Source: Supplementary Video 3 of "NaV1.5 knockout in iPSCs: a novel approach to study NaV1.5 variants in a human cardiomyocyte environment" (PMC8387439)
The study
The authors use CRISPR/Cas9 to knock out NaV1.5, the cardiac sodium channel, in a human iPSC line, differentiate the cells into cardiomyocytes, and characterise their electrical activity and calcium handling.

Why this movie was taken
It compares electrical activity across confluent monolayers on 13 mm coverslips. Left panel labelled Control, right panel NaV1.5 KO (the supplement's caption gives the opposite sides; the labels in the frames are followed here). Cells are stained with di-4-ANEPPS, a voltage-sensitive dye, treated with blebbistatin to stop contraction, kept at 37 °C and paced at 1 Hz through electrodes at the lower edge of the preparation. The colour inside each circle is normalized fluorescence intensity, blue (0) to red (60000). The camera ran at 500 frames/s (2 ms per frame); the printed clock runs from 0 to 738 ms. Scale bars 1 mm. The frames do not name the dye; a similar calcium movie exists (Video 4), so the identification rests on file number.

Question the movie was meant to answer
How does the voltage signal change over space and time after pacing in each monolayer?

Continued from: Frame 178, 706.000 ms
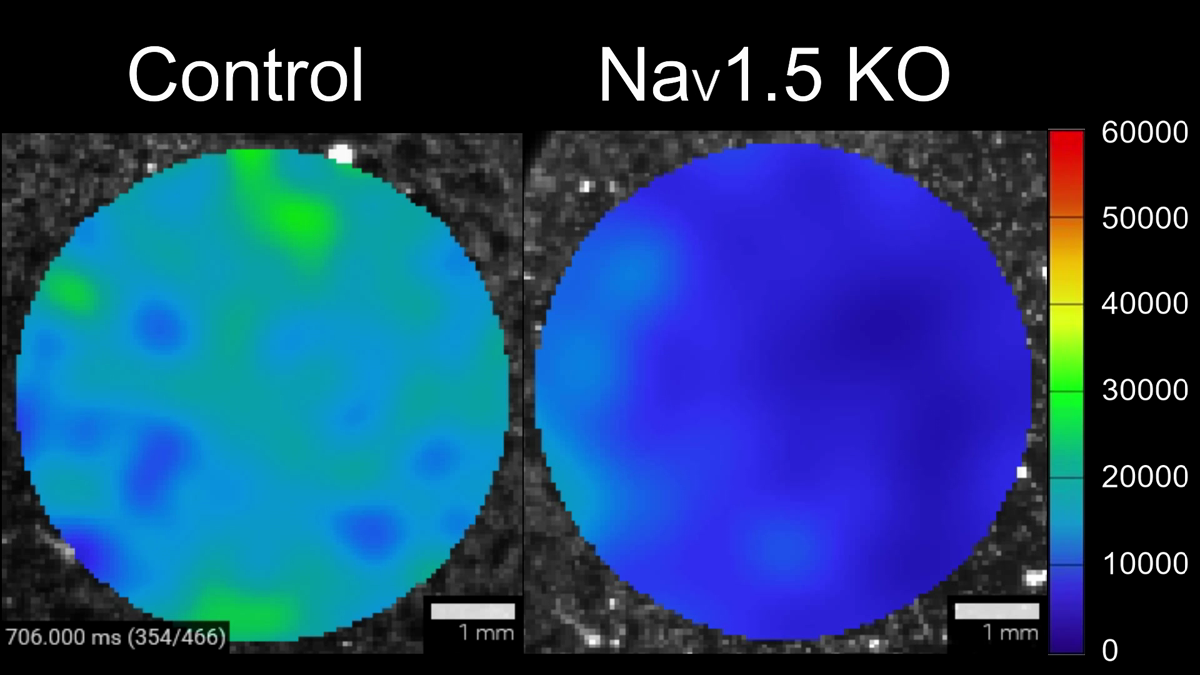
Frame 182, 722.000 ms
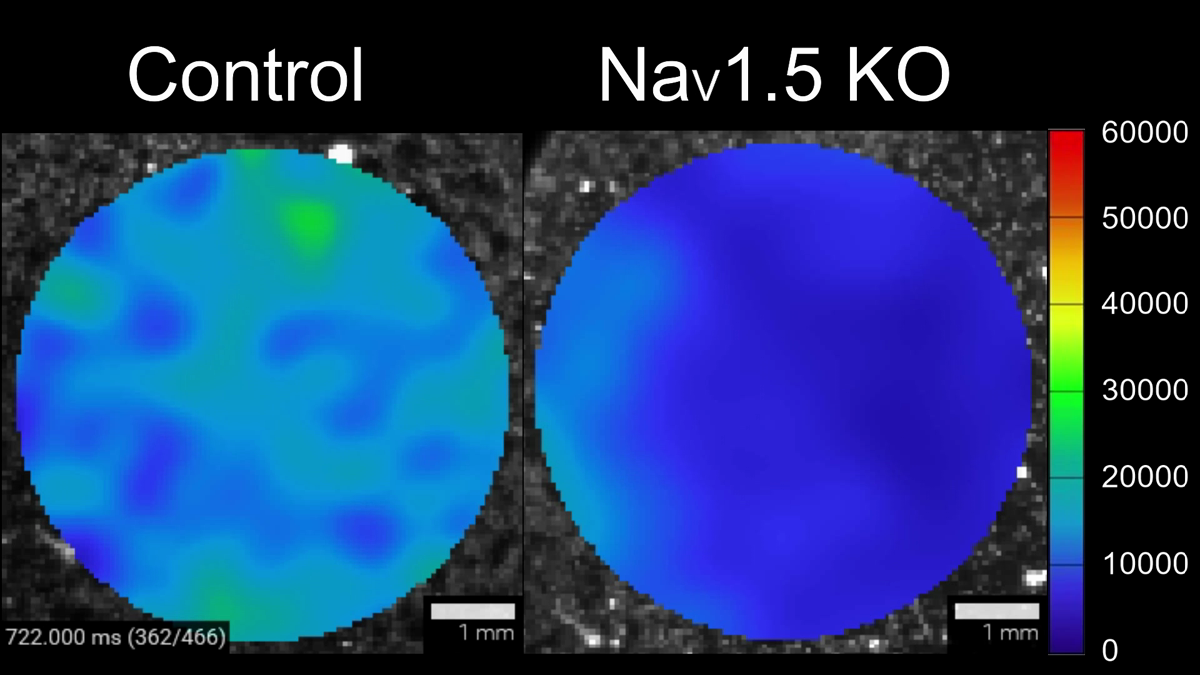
The control sheet continues its slow final repolarisation, with every cell now below half amplitude. Typical cells sink from about 16,000 to 14,000 in 16 ms, just over 100 units per ms, so the slowing seen before deepens. That fits a driving force for potassium efflux that shrinks near rest, perhaps with little IK1 to speed the end.

Recovery stays patchy. An arc of mid-sheet cells and a patch at the upper early-firing edge drop by about 3,000, growing out of formerly average tissue rather than spreading from one side. The small early-firing patch that stayed near 24,000 falls to about 20,000, faster than its surroundings, which favours delayed recovery over a fixed offset. The upper patch also shrinks, its core falling from about 28,000 to 25,000.

Knockout cells remain at rest. Their lower lobe fades without spreading, as expected of noise, while the early margin keeps its offset.

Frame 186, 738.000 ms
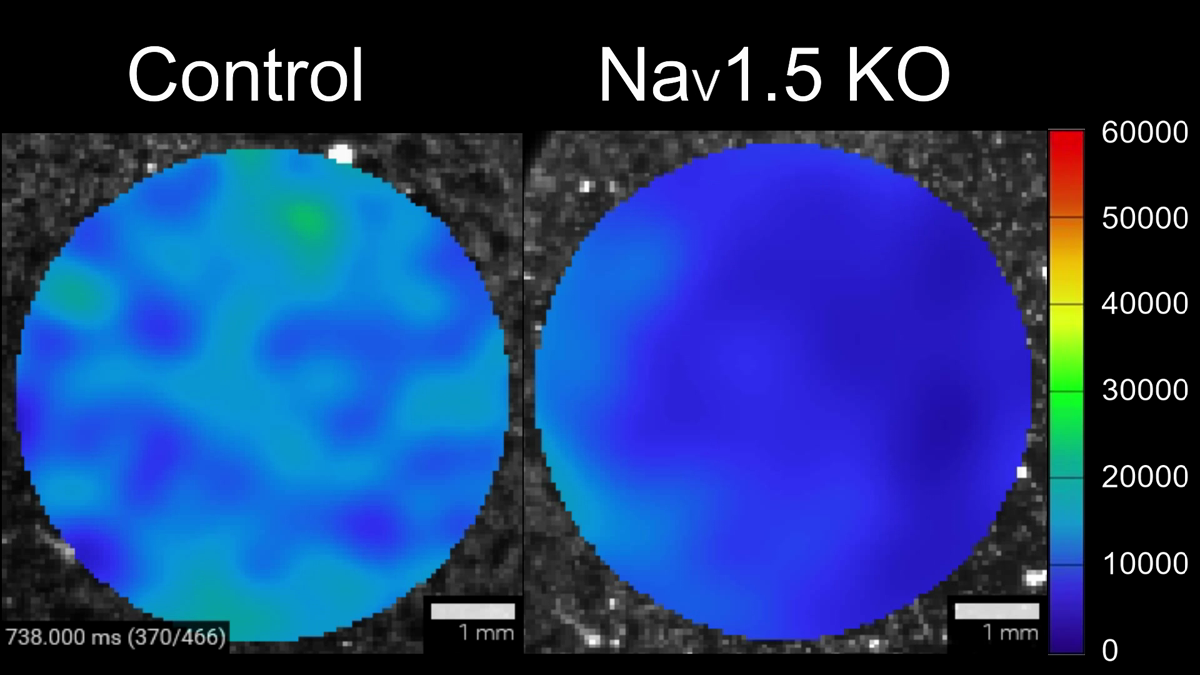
The control sheet is still in the tail of its repolarisation when the movie ends. Typical cells sink from about 14,000 to 13,000 in 16 ms (some 60 to 70 units per ms), so recovery keeps slowing without a final acceleration. The upper patch falls faster, its core going from about 25,000 to 22,500, as expected of late-recovering cells catching up. The small early-firing patch also slips, from about 20,000 to 18,000, slightly faster than its surroundings, in keeping with delayed recovery there.

Knockout cells remain at rest. Their lower early side reads slightly higher, but the shading flickers and no front forms.

Over this beat, the knockout sheet conducted about six times more slowly than the control (2 against 12 cm/s), and its action potentials lasted a little over a third as long. The slowing fits loss of NaV1.5 and supports the frame labels over the caption's. The shortening is not easily blamed on that loss: the same laboratory found longer action potentials in knockout cells under patch clamp (PMC10544896). With one sheet of each, differences in maturity, cell type or other currents are as likely.

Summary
Paced cardiomyocytes depolarise neighbours through gap junctions. Normally NaV1.5 sodium current gives the fast upstroke, calcium current holds the plateau and potassium currents restore rest. In the control sheet, excitation starts at 6 to 14 ms, crosses at about 12 cm/s and covers the sheet by about 57 ms. Its cells then hold a plateau, which sinks slowly to about 44,000 by 526 ms. Repolarisation quickens gradually from about 600 ms, patchily but almost everywhere at once, is fastest near 690 ms, and is unfinished at 738 ms.

The knockout sheet still conducts, at only about 2 cm/s, probably on calcium current. Its last cells cross half amplitude at about 300 ms. By 262 ms its early-firing side is already recovering while far cells remain unexcited. Recovery then follows firing order approximately, crossing half amplitude everywhere by about 555 ms and approaching rest by 614 ms. Neither sheet re-fires or shows re-entry.

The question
In the control, depolarisation sweeps the sheet in roughly 50 ms, and half-amplitude duration is about 610 ms mid-sheet. In the knockout, a front crosses about six times more slowly, followed by a broad recovery tail, with durations from about 200 ms at the early and lower margins, through 220 ms mid-sheet, to about 275 ms at the upper far edge. The early frames (26 to 70 ms) and 262 ms show conduction; 526, 670 and 738 ms show recovery.

The movie answers clearly for this beat, but only partly for the effect of NaV1.5 loss. The slowing agrees with the laboratory's own report that complete absence of NaV1.5 slows conduction, and both speeds fall near the 2 to 20 cm/s known for such monolayers (PMC10544896). The control's upstroke takes about 10 ms, whereas calcium in the companion movie climbs for over 200 ms, so the signal is voltage. There is one sheet of each, no visible stimulus, entry from the side rather than the stated electrode edge, separate normalization and conflicting panel labels.

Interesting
1. Knockout conduction stays steady despite its slowness. Calcium current may sustain it, although other sodium channels or weak coupling could contribute. In the calcium movie the rise also crosses the knockout several times more slowly (roughly 130 against 30 ms). The steady speed is well supported, its mechanism is not. Compare nifedipine, tetrodotoxin and NaV1.5 rescue, and measure upstrokes and coupling.

2. The knockout signal lasts a little over a third as long, giving an excitation wavelength near 5 mm, against some 75 mm in the control. This runs against the laboratory's patch-clamp finding of longer action potentials without NaV1.5 (PMC10544896), and in the calcium movie the knockout transient is only about a quarter shorter (480 against 640 ms). Losing late sodium current is therefore a doubtful cause; differing maturity, cell type, or potassium and calcium currents between sheets may matter more. Short wavelengths could favour re-entry. Measure durations in many matched sheets and cells, and apply premature stimuli to larger sheets.

3. Control recovery is patchy, with islands lasting about 40 ms less than the most depolarised tissue although they did not fire earlier. They are absent at rest before the beat, and their gap from that tissue shrinks as the sheet nears rest, so a fixed dye offset does not explain them; drift or normalization still might. Local differences in potassium current or cell type could, with moderate confidence. Check whether islands recur across beats using ratiometric voltage imaging, then stain for channels and chamber markers.

